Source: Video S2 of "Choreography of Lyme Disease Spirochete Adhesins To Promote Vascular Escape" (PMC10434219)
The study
The authors inject Borrelia burgdorferi into the bloodstream of living Cd1d−/− mice, which lack invariant NKT cells, and use intravital microscopy of the tissue around the knee joint to study how the bacteria leave postcapillary venules and what three bacterial surface adhesins do in this. Neutrophil adhesion to the vessel wall is their readout of endothelial activation; elsewhere they score a neutrophil as adherent if it stays still for at least 30 s.

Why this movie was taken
It is the infected example, filmed 24 h after infection with GFP-expressing B. burgdorferi (strain GCB726); Video S1 is the uninfected counterpart. Red: neutrophils (PE anti-Ly6G). Blue: vessel endothelium (Alexa Fluor 647 anti-PECAM-1). Green: spirochetes, though none are obvious in the first and last frames. Single panel. The printed clock runs from 0 to 23.9 s; acquisition is stated as eight frames per second. Scale bar 50 µm.

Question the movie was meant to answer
Where are the neutrophils in the knee-joint vessels of an infected mouse, and how do they behave over about 24 s?

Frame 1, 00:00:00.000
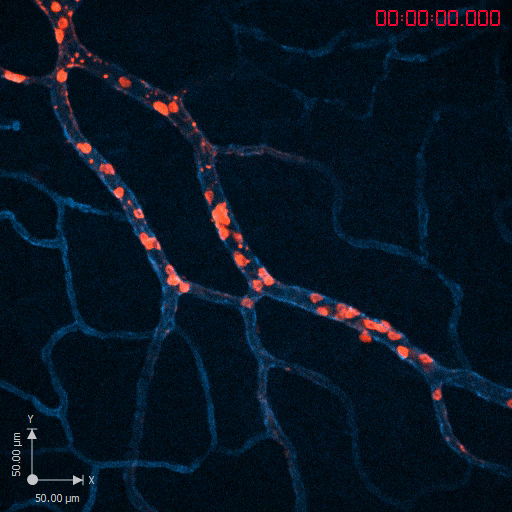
Blood drains from narrow capillaries into wider postcapillary venules, where the endothelium, outlined here by PECAM-1, controls leukocyte exit. In inflamed venules generally, endothelial selectins slow passing neutrophils into rolling, then chemokines and integrin binding to ICAM-1 arrest them. Endothelium that senses *Borrelia*, directly or through cytokines, can switch this program on, so neutrophil adhesion serves as a readout of activation. These Cd1d−/− mice lack the iNKT cells that other work shows help restrain *Borrelia* around joint vessels. The movie asks which neutrophils hold their place against flow.

At 24 h of infection, Ly6G-positive neutrophils are already concentrated in the connected venules, roughly 20 µm wide, singly and in clusters, many against the wall or at branch points. The surrounding capillaries are nearly empty, which fits venule-restricted recruitment rather than general plugging of small vessels. Most cells are compact and sharply outlined, so they are probably slow or arrested, but one frame cannot separate adhesion from rolling. One neutrophil bulges beyond the lower venule's outline; it may be emigrating or lie at another depth. Smaller Ly6G-positive specks could be neutrophil fragments or thin cell parts crossing the focal plane. No spirochetes are evident, so nothing here shows direct contact between bacteria and neutrophils.

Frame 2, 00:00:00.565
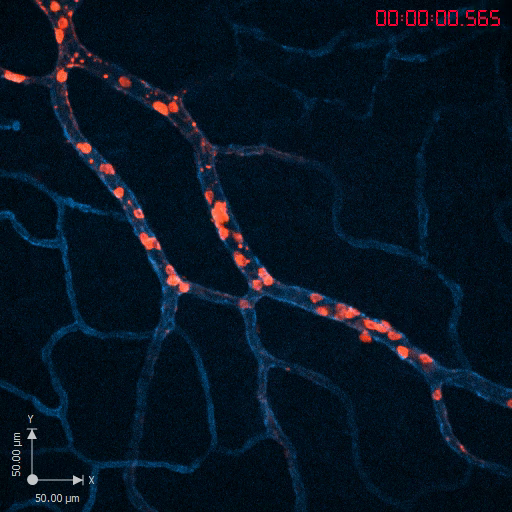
Nearly all the neutrophils hold their place against the blood over this half second, so they are bound to the endothelium or rolling too slowly to show. Cells carried freely in venules usually travel hundreds of micrometres per second and would already have left their positions. The cells at the branch points, the crowd in the lower venule and the bulging neutrophil keep their places and outlines, as do most of the small Ly6G-positive specks, which therefore also seem attached rather than drifting. The clock skips several of the stated eight images per second here, and the two pictures are so alike that part of this stillness may be an image that was barely renewed.

One exception is probably rolling. The neutrophil where the connecting vessel meets the central venule shifts about 2–3 µm into that vessel. The large central cluster changes only slightly at its edge, too little to call movement. A few µm per second fits slow rolling, probably on selectin bonds that form and break, but continued travel is needed to confirm it. Half a second cannot meet the 30 s criterion for adhesion.

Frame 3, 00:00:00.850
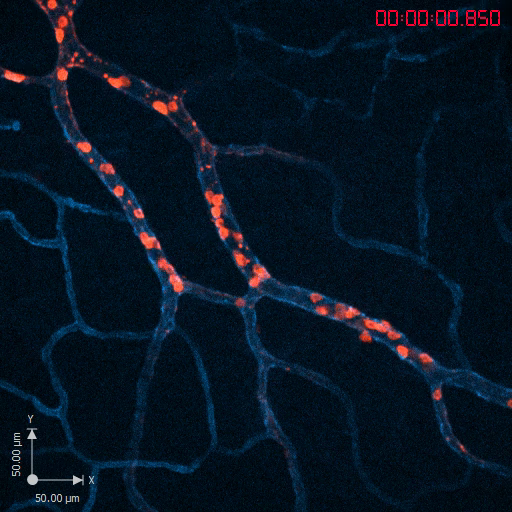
A subset of neutrophils is now rolling, some of them in leaps, while most stay bound to the venule wall. At the lower junction of the left venule, one neutrophil appears about 20 µm ahead of the group, having apparently just left it, while another slides about 6 µm along the wall and a small one between them stays put. The neutrophil in the connecting vessel advances about 4 µm farther. Even the leap, up to about 70 µm/s, is below usual free flow. The slower shifts fit selectin-mediated rolling, with bonds at the trailing edge breaking as new ones form in front, and the leap probably means that most bonds let go at once. The branch-point neutrophils I called stationary are not all held.

The shifts share a heading, toward the upper junction where the venules converge, so blood probably drains that way. The front of the large central cluster moves about 10 µm and meets a dimmer neutrophil that stays put, while its rear holds, so it was probably overlapping rollers and adherent cells, not a fixed aggregate. Farther along, a bright neutrophil appears beside a dimmer one, perhaps just caught from the stream. Cells in the lower right venule, including the bulging one, hold still.

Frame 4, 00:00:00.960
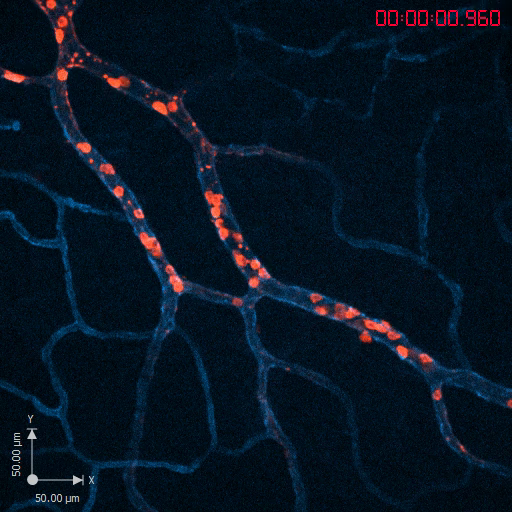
Rolling here is stop-and-go, with neutrophils held loosely enough for flow to pull some free in bursts while others touching them stay put. At the lower end of the central venule, the packed group opens into three neutrophils in 0.11 s: the leading one advances about 7 µm and the other two hardly move. In the left venule, a neutrophil just ahead of the junction appears to jump 10–15 µm and catch up with the cluster downstream, though overlap makes its identity uncertain. Such steps, roughly 70–120 µm/s, probably mean that too few selectin bonds held for a moment.

The neutrophil in the connecting vessel advances another 3 µm, near 25 µm/s, and its third shift in the same direction supports rolling. Near the upper junction, the bright neutrophil edges away from its dimmer neighbour at similar speed. Cells in the lower right venule remain still, so binding differs between segments or individual cells.

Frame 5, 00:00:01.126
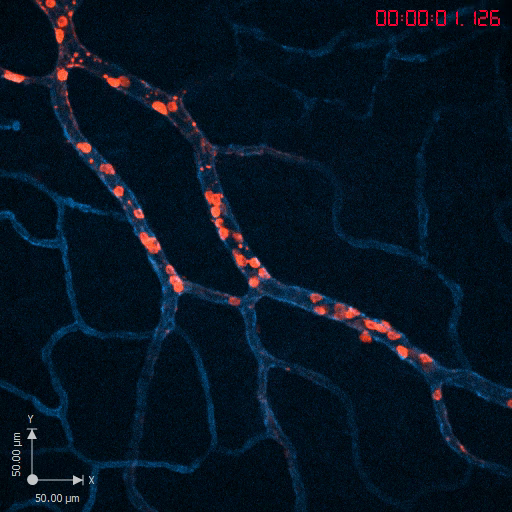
Rolling slows over these 0.17 s, and most neutrophils keep their hold on the endothelium. In the lower central venule, the leading neutrophil that had just broken from the packed group creeps only about 1–2 µm, near 10 µm/s after about 65 µm/s, and the two behind it stay put. This braking probably means that new selectin bonds formed after the jump. It now sits close beside the neighbour ahead, so crowding could also have slowed it; arrest would require it to stay there.

The neutrophil in the connecting vessel keeps rolling about 3 µm toward the left venule, near 17 µm/s. In the left venule, the rear of the cluster draws up by roughly 3 µm behind a stationary front, as if a roller were catching up with held cells, though overlap hides its identity. The branch-point cells that moved earlier are now still, so one neutrophil can switch between rolling and pausing. The bulging neutrophil has not moved, and no neutrophil visibly exits a venule.

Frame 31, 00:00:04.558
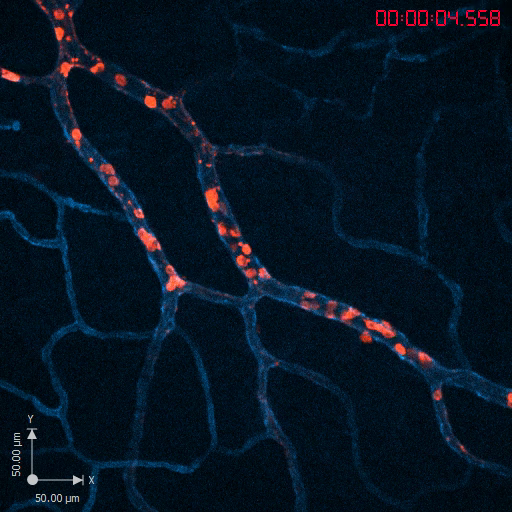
Slow rolling dominates, and it sorts the neutrophils into travellers and cells that hold. Over 3.4 s, the neutrophil in the connecting vessel covers about 50 µm and reaches the cells at the lower junction of the left venule. Its average speed, near 16 µm/s, matches its earlier pace and confirms rolling. Others advance only 10–20 µm (roughly 3–6 µm/s): the front cell in the left venule, cells near the bottom of the central venule, and the bright neutrophil that leaves its dimmer, nearly stationary neighbour behind. The slower cells probably keep more selectin bonds, perhaps with partial integrin engagement.

One left-venule roller draws up behind a held cell, showing how clusters can form without true cell–cell aggregation. In the lower right venule, which I described as still, the leading neutrophils have crept about 7–10 µm, so some there were slow rollers. The bulging neutrophil remains in place, with no visible sign of progressing exit.

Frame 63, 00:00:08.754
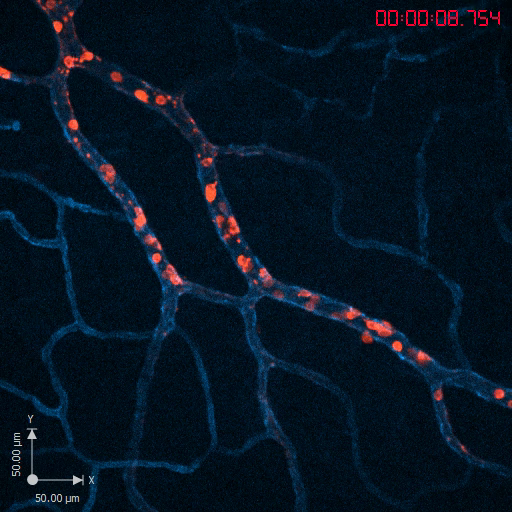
Slow rolling continues along the connected venules, and most neutrophils move forward without visibly detaching or leaving the vessel wall. Over 4.2 s, the leading left-venule cell, the large bright central neutrophil and a bright and a dim neutrophil just before the upper junction advance about 3–11 µm, near 1–3 µm/s. Farther along, the dimmer cell I called nearly stationary moves about 5 µm, so it is a slow roller too, while its brighter neighbour has reached the junction. This pace probably reflects many selectin bonds, perhaps with partial integrin engagement.

Clusters keep exchanging members. As the roller from the connecting vessel merges with the junction group, a neutrophil from that group rolls off along the opposite wall of the left venule. Ahead of it, two left-venule neutrophils that were separate now touch. In the central venule, a dim neutrophil emerges from beneath the large bright one and rolls about 20 µm past it in roughly 1.3 s, near 16 µm/s, so neighbours on one stretch of endothelium differ severalfold in speed.

In the lower right venule, one neutrophil apparently rolls out ahead, another enters from upstream, and others barely move. The bulging neutrophil and the one in the lower side branch hold, making them candidates for firm adhesion, but this movie is too short to meet the 30 s criterion.

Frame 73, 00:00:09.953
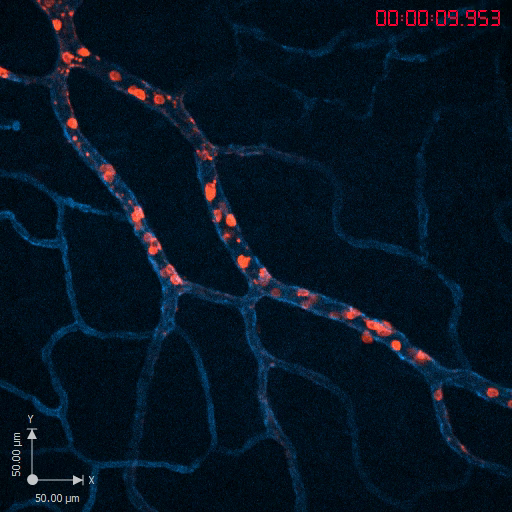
Neutrophils keep rolling at individual speeds, so the clusters go on rearranging while the venule wall stays well occupied. In the left venule, one neutrophil rolls about 10 µm in 1.2 s (near 8 µm/s) and closes on the cell ahead, while the junction group behind it separates into two cells. In the central venule, a packed group resolves into a bright neutrophil and dimmer neighbours, again arguing against a fixed aggregate.

The dim neutrophil ahead of the large central one advances about 8 µm to the next branch point, while the large cell moves only about 2 µm. The two share similar flow, so the difference probably comes from bond number or position in the stream. The dim cell now looks smaller and irregular, perhaps because it is partly out of focus and lies over Ly6G-positive specks on the wall there.

At the far lower right, another neutrophil rolls about 7 µm toward the crowded segment, where most cells, including the bulging one, barely move.

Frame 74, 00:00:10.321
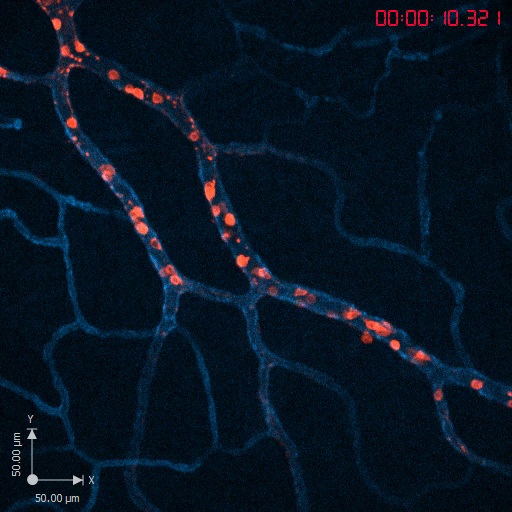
A few neutrophils advance much farther than their neighbours, so creeping and faster rolling again coexist. At the central venule's upper branch point, the dim, irregular neutrophil becomes a rounded cell about 20 µm downstream. Its Ly6G now forms a ring, as expected for a surface antigen cut in optical section, so its ragged look probably came from focus and overlap, not fragmentation. Ly6G-positive specks stay behind on the wall. The large bright cell upstream barely moves, supporting differences in bonding between individual cells.

In the left venule, a bright neutrophil now sits against the cell ahead, having advanced 10–25 µm depending on which member of the trio it was, while a ring-shaped neighbour stays in place. Far upstream, the lone roller covers about 17 µm toward the crowded lower right segment. Two cells at the upper junction advance about 5 µm. The bulging and side-branch neutrophils still hold.

The clock implies about 45–55 µm/s for the fastest two, but the whole picture, including PECAM-1 and the background, is renewed at this point and several exposures are missing. Their true timing is therefore uncertain, and a sudden loss of bonds need not be the cause.

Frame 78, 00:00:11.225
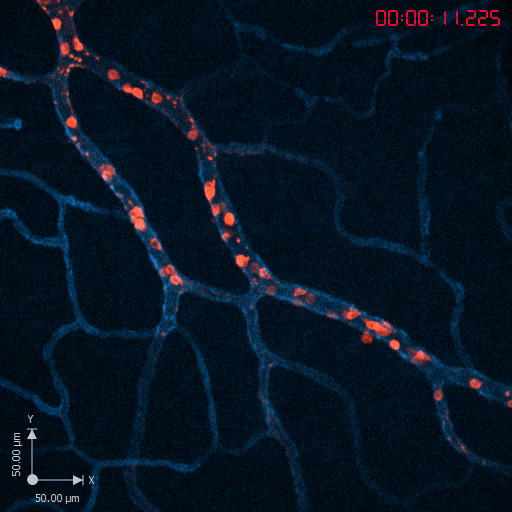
Most neutrophils creep or hold, and the ones that had just moved far now advance slowly. The rounded cell near the upper branch point of the central venule advances only about 1–2 µm in 0.9 s, while the lone roller far upstream covers about 4–6 µm, near 5 µm/s. Both go slowly without nearby cells blocking them, so selectin bonds, perhaps helped by integrins, probably limit them more than crowding does. How sharply they slowed is unclear. The picture hardly changes for the first half second, so part of that stillness may be a barely renewed image, and their earlier speeds are uncertain.

In the left venule, the bright neutrophil rolls about 5 µm and presses against the held cell ahead, while the ring-shaped neighbour behind stays put, another cluster built by catching up. At the lower end of the central venule, a dim neutrophil now shows between the held cell at the junction and the next bright one downstream, probably a roller leaving the packed group. The two cells at the upper junction creep at most about 3 µm. Most others, including the bulging and side-branch neutrophils, hold, and none visibly detaches.

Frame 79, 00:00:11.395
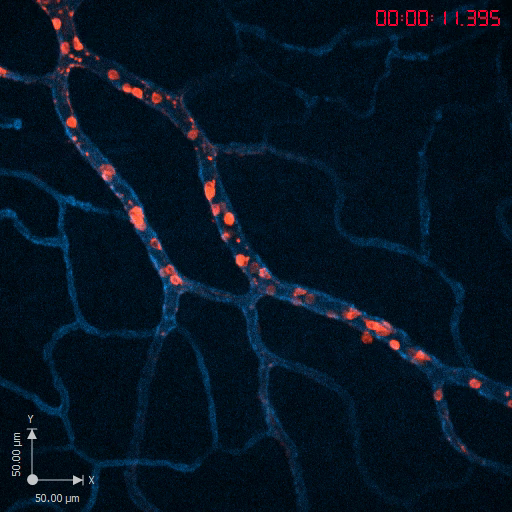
Almost every neutrophil keeps its grip on the endothelium over these 0.17 s. The exception is the left-venule pair, where the notch between the two cells fills in and they become one elongated, bright Ly6G-positive body. Its front and rear edges have barely moved, so the leading cell is still held. The bright rear neutrophil has probably slid a few µm alongside or over it, still rolling but blocked from moving straight ahead. This need not mean cell–cell adhesion. A third neutrophil passing over the pair, or a small focus shift, could give a similar outline, since one optical section cannot separate overlapping cells.

Elsewhere, the rounded neutrophil near the central venule's upper branch point and the lone upstream roller stay where they were braked, so their recapture holds for now. The bulging neutrophil shows no progress toward exit. This interval is too short to tell a pause from firm adhesion.

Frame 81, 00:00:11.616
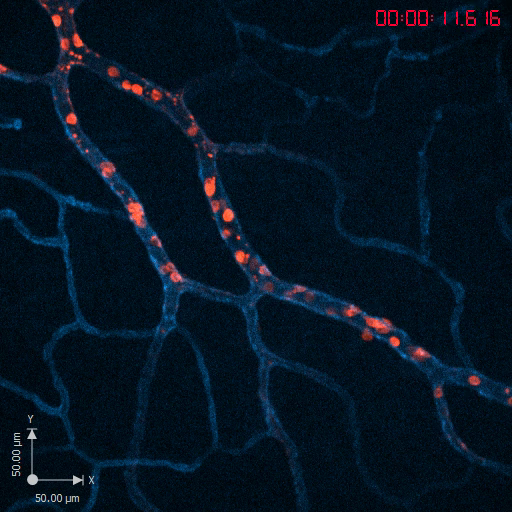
Almost all the neutrophils stay bound over this 0.22 s. Ly6G-positive cells and wall specks shift together by about 3 µm, whichever way their venule runs. Even the bulging neutrophil takes part, so this is probably tissue movement or misregistration against the PECAM-1 signal, not synchronized rolling. Earlier displacements of only 2–3 µm within a single interval are therefore weak evidence of rolling on their own, although the longer journeys still support it.

Allowing for that shift, the front of the elongated left-venule body hardly advances, and its outline becomes lobed and uneven again. This fits overlapping neutrophils better than a true merger: one probably still holds while another rocks or rolls against it. The junction pair upstream stays together. In the lower central venule, a dim neutrophil may creep another 2–3 µm along the vessel, too little to be sure. The recaptured cells show no new surge, and no neutrophil visibly detaches or emigrates.

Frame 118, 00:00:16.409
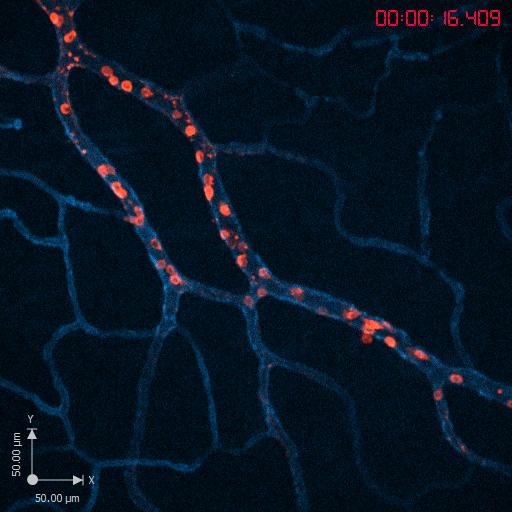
Slow rolling is broken by a fast dash over these 4.8 s, and both carry neutrophils well beyond the roughly 3 µm of tissue jitter. In the central venule, one neutrophil leaps about 30 µm in a quarter of a second, draws level with the large bright cell, overtakes it and rolls on past the branch point, about 85 µm in roughly 3 s. The leap probably marks a moment with few bonds. In flow chambers, breaking one load-bearing membrane tether makes a rolling neutrophil jump forward (PMC4928115). The large bright cell also proves to be more than one neutrophil, since one rolls nearly 40 µm ahead while another stays within about 10 µm. The stretch behind the upper file fills with these cells.

In the left venule, the elongated body comes apart. A bright neutrophil, with a second closing up on it, now lies about 25 µm ahead (near 5 µm/s), just behind a held cell, while dimmer cells remain by the side-branch mouth. It was therefore an overlap of rollers and slower cells, not a fused or tightly bound aggregate.

Four neutrophils near the upper junction advance about 6–14 µm in file. One also appears where the connecting vessel begins, perhaps diverted from the lower right venule. The lone upstream roller advances about 18 µm (near 4 µm/s), so its slowing was not lasting arrest. The bulging and side-branch neutrophils have held throughout, consistent with firm adhesion, but neither visibly advances toward exit.

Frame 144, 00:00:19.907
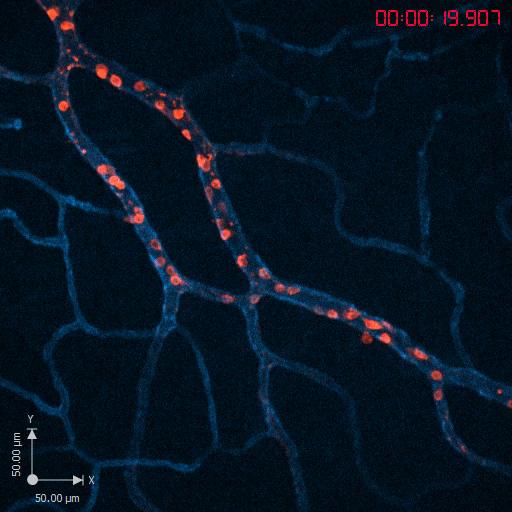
Rolling and holding now divide the neutrophils more sharply, often within one vessel segment. Over 3.5 s, the left venule's junction group, two neutrophils at the lower end of the central venule and the bulging and side-branch cells all keep their places, as expected with stronger, probably integrin-assisted, binding. Past them, upper central neutrophils advance roughly 10–25 µm (3–7 µm/s).

Some rollers still break loose and are caught again. In the lower right venule, a neutrophil leaves the crowd beside the bulging cell, dashes about 30 µm past a held neighbour in under half a second, and then nearly stops. Nothing lies close ahead of it, so new bonds probably caught it. Another dash in the lower central venule ends among the cells ahead. Retention here therefore seems to be a repeated gain and loss of bonds as well as lasting arrest.

A neutrophil rolls about 20 µm along the connecting vessel (near 6 µm/s) and another enters behind it, supporting diversion from the lower right venule. Where that venule meets the junction, two neutrophils now sit where one did, probably a roller slipping past a held cell. The lone upstream roller covers about 16–19 µm and reaches the side-branch mouth. The left venule's rollers gain about 7–10 µm, closing on the cell ahead. No neutrophil visibly emigrates.

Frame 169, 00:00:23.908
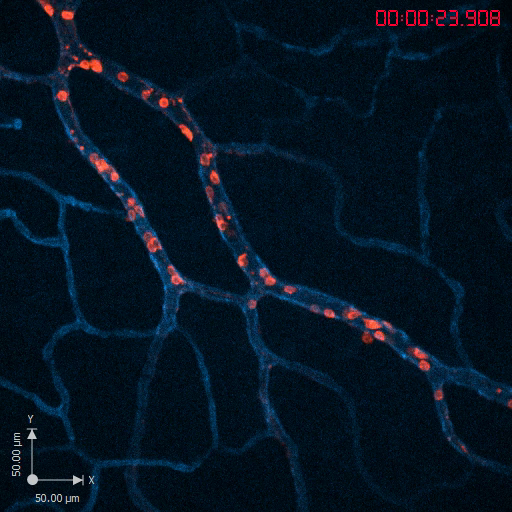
Most neutrophils in this infected venule network roll slowly past a minority that hold to the endothelium, and the movie ends without visible emigration. Over the last 4 s, the file nearing the upper junction advances about 17–26 µm (4–6 µm/s), and the leading cells close up there. The lone upstream roller covers about 15 µm and stops just behind a held neutrophil.

The connecting vessel empties as its neutrophil speeds up to roughly 30–50 µm/s and reaches the left venule. Within another 0.3 s, a brighter body replaces the two ring-shaped cells beyond the junction, and the rear one has left its place, about 15–20 µm behind its partner. The arriving neutrophil probably ran into this pair, or the rear cell broke loose by itself, since overlap hides which. The two neutrophils at the junction itself hold. Farther along the left venule, rollers crowd against slower cells.

The bulging and side-branch neutrophils have held for nearly 24 s, short of the 30 s criterion. Sustained selectin-type rolling with selective retention fits activated endothelium, probably with integrin binding in the cells that hold. With no spirochetes evident, the trigger stays unseen, and attributing this to infection requires the uninfected comparison.

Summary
Neutrophils slow and stop where venular endothelium offers enough selectin bonds, then chemokine and integrin support, to resist flow. From 0 s, Ly6G-positive neutrophils already crowd the connected venules, and capillaries stay nearly empty.

Over 24 s most roll slowly toward the upper junction. The left venule's leading cell covers about 54 µm (near 2 µm/s), while a neutrophil in the narrow connecting vessel averages about 14–16 µm/s until 4.6 s. Rolling is stop-and-go. Single cells dash 13–30 µm in about 0.2–0.4 s and then creep, in the left venule near 2.5 s, the central venule near 12.1 s and the lower right venule near 18.9 s. Rollers catch up with held cells, overlap and separate again, so clusters are mostly temporary traffic. The bulging and side-branch neutrophils hold to the end, and about eight places inside the venules stay occupied almost throughout.

Two effects limit the reading. Held cells and wall specks shift about 3 µm together roughly every 0.6 s, probably with breathing. The picture is fully renewed at 10.3 and 20.8 s, and exposures are skipped there and at the start, so speeds near 0–0.9, 10.3 and 20.8 s are uncertain. No neutrophil visibly emigrates.

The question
The movie answers it partly. Location is clear: in every frame, neutrophils occupy the connected venules, in contact with or close to the endothelium, with very few in capillaries. One elongated neutrophil in a narrow vessel beside the upper junction creeps out of view by about 13 s. Behaviour is fairly clear: tracks along the venules show widespread slow rolling at roughly 1–7 µm/s, brief dashes, and a minority that hold.

Firm adhesion is not settled, because 24 s falls short of the 30 s criterion. The uninfected Video S1 shows a single neutrophil in a comparable field, against roughly 35–50 here. That cell also rolls, near 5 µm/s, then creeps, so what differs most between the two films is the number of neutrophils. This supports activated endothelium, but one field from each condition cannot establish an effect of infection. Counts from several mice are needed. No spirochetes are evident, and faint ones could be lost because the dim background is hardly renewed between refreshes.

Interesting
1. Small Ly6G-positive specks lie on the venule walls while neutrophils pass. Many keep their places, but some creep, one in the left venule by about 15 µm in 24 s, and some trail a rolling cell. They could be membrane left by rolling cells, as tethers or fragments, or antibody bound elsewhere. In flow chambers, rolling neutrophils form tethers 2–30 µm long (PMC4928115). Membrane dye, an isotype control and platelet labelling would test this.

2. Dashes end in slow creeping, sometimes with no cell close ahead. Breaking of a load-bearing tether makes neutrophils jump in flow chambers (PMC4928115), and new bonds could catch them. No tether break is visible here, so this is a guess. Faster imaging with a membrane dye, tracer beads for flow, and selectin-blocking antibodies would separate bond loss from a change in flow.

3. The bulging neutrophil lies outside the PECAM-1 outline and never moves beyond the shared tissue shift, perhaps because it has already emigrated or is paused beneath the endothelium or pericytes. Its position is clear, but its depth is unknown. A z-stack with basement-membrane and pericyte markers, followed for 30 min, would tell.

